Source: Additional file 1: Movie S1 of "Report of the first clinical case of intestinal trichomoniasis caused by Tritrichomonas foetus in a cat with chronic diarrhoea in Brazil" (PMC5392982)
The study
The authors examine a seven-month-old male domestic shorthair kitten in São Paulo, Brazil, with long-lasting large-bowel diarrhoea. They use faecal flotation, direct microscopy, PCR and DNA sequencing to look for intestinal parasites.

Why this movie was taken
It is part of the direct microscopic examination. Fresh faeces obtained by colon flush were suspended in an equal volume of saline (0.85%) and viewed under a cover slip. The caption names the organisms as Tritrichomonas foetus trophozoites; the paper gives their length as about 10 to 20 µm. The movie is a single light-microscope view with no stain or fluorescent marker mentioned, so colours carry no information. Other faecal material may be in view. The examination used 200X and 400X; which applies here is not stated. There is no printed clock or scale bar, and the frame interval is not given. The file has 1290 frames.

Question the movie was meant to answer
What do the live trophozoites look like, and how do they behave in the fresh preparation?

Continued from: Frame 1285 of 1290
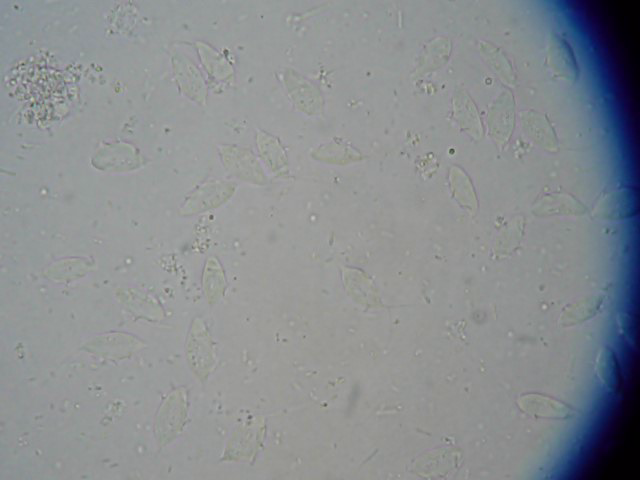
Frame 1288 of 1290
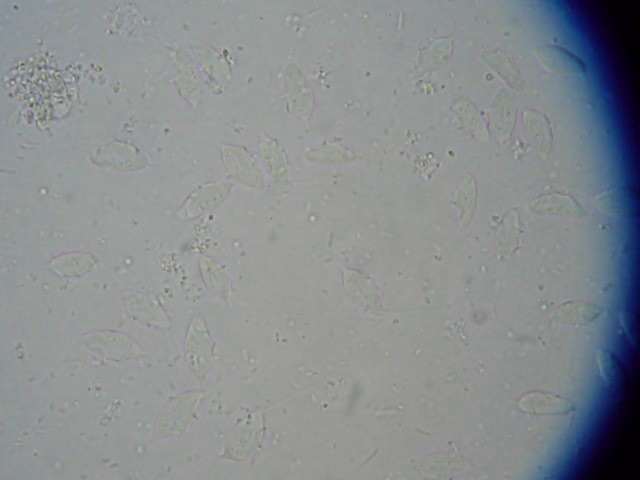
The trophozoites are still rolling and swinging almost in place at the end of the movie, while nearby debris holds still. Just inward of the rim group, one cell swings through upright to lean the opposite way, shifting only about a quarter of its length. Its rimward side stays a smooth arch while the other becomes more irregular, so uneven flagellar thrust is probably turning it as the undulating membrane rolls or waves into profile. A cell below, beside a small debris clump, also turns more upright and shows clearer bumps on its rim-facing side.

Contacts remain loose. Two cells that met tip to tip near the rim now have a gap between them. In the trio above, the outer partners turn and change outline while the middle one barely moves, so closeness does not lock them together.

The central cell stays nearly in place, and its sideways thread is still faintly visible at almost the same angle. That flagellum shows no net sweep over this short step, although a fast beat between frames would go unseen. Bodies remain tapered, with no clear division.

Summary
*Tritrichomonas foetus* trophozoites are single-celled flagellates of the cat large bowel. From other work, three anterior flagella pull the cell, a recurrent flagellum drives the undulating membrane, and an axostyle stiffens the body. Real time is unknown, so I give frame numbers. Frame 1 shows about thirty tapered cells among faecal debris. By frame 163 they had moved while most debris stayed put, so they were swimming. Closely spaced frames (358–421) showed mostly rocking, pivoting and rolling with short advances; outlines alternated between smooth and scalloped, probably as the undulating membrane came in and out of profile. Fine threads, probably flagella, appeared and vanished. Over longer spans (421–1231), wandering paths reshuffled the field. Groups formed by arrival, and many broke up, such as the three-cell stack at 907 that had scattered by 1069. Not all contacts were brief: two cells that met by 358 travelled side by side for more than four body lengths until about 718, and another two did so for nearly four (about 1081–1231). One cell stayed beside its debris clump for the whole movie. At frames 1282–1288 cells were still motile and mostly tapered, with no clear division.

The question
The movie answers the question partly: clearly for general appearance and behaviour, poorly for the motility machinery. Live trophozoites are spindle- or lemon-shaped with granular interiors, often smooth on one side and scalloped on the other (frames 1, 364, 409). Most swim without a shared direction, wobbling, turning and rolling more than travelling straight (358–421, 583, 745), a few stay in place or move in pairs, and activity lasts to the end (1282–1288). Flagella are glimpsed as threads (364, 409, 583, 1285) but cannot be counted, and neither their beat nor the membrane's wave direction can be followed. Without a clock or scale, speed and size cannot be measured. Appearance alone does not establish species; that rests on the paper's PCR and sequencing.

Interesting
1. The cell near the rim twice became bumpy only after a fast swing slowed (409, 421). Turning and rolling may be separate phases of the flagellar cycle. Low confidence: one cell, a membrane wave could look similar, and the optical shadow lay close during the first swing. High-speed phase-contrast or DIC imaging of many cells could test this.

2. Some trophozoites seem to attach or couple. One held its place and tilt beside debris throughout (1–1288) while its edge kept changing, and a broad, angular cell kept its pointed tip almost in place from about 79 to the end, shifting less than a body length as its body slowly swung round. Two pairs travelled together (358–718, 1081–1231). High confidence that residence and pairing were long, low on cause: adhesion, an anchoring axostyle tip, entangled flagella, feeding, shared flow or failing thrust. Track many cells under gentle flow, with a viability dye and fluorescent bacteria.

3. Small particles moved while nearby clumps stayed put, some with cell contact (421, 1069), one without visible contact (1231), and the first pair shoved a debris patch by about half a body length (637–721). Swimmers may stir their surroundings, perhaps bringing bacteria within reach. Moderate confidence for pushing, low for flow, since the particle might be motile. Tracer beads with live and immobilised trophozoites, in saline and in mucus, would tell.

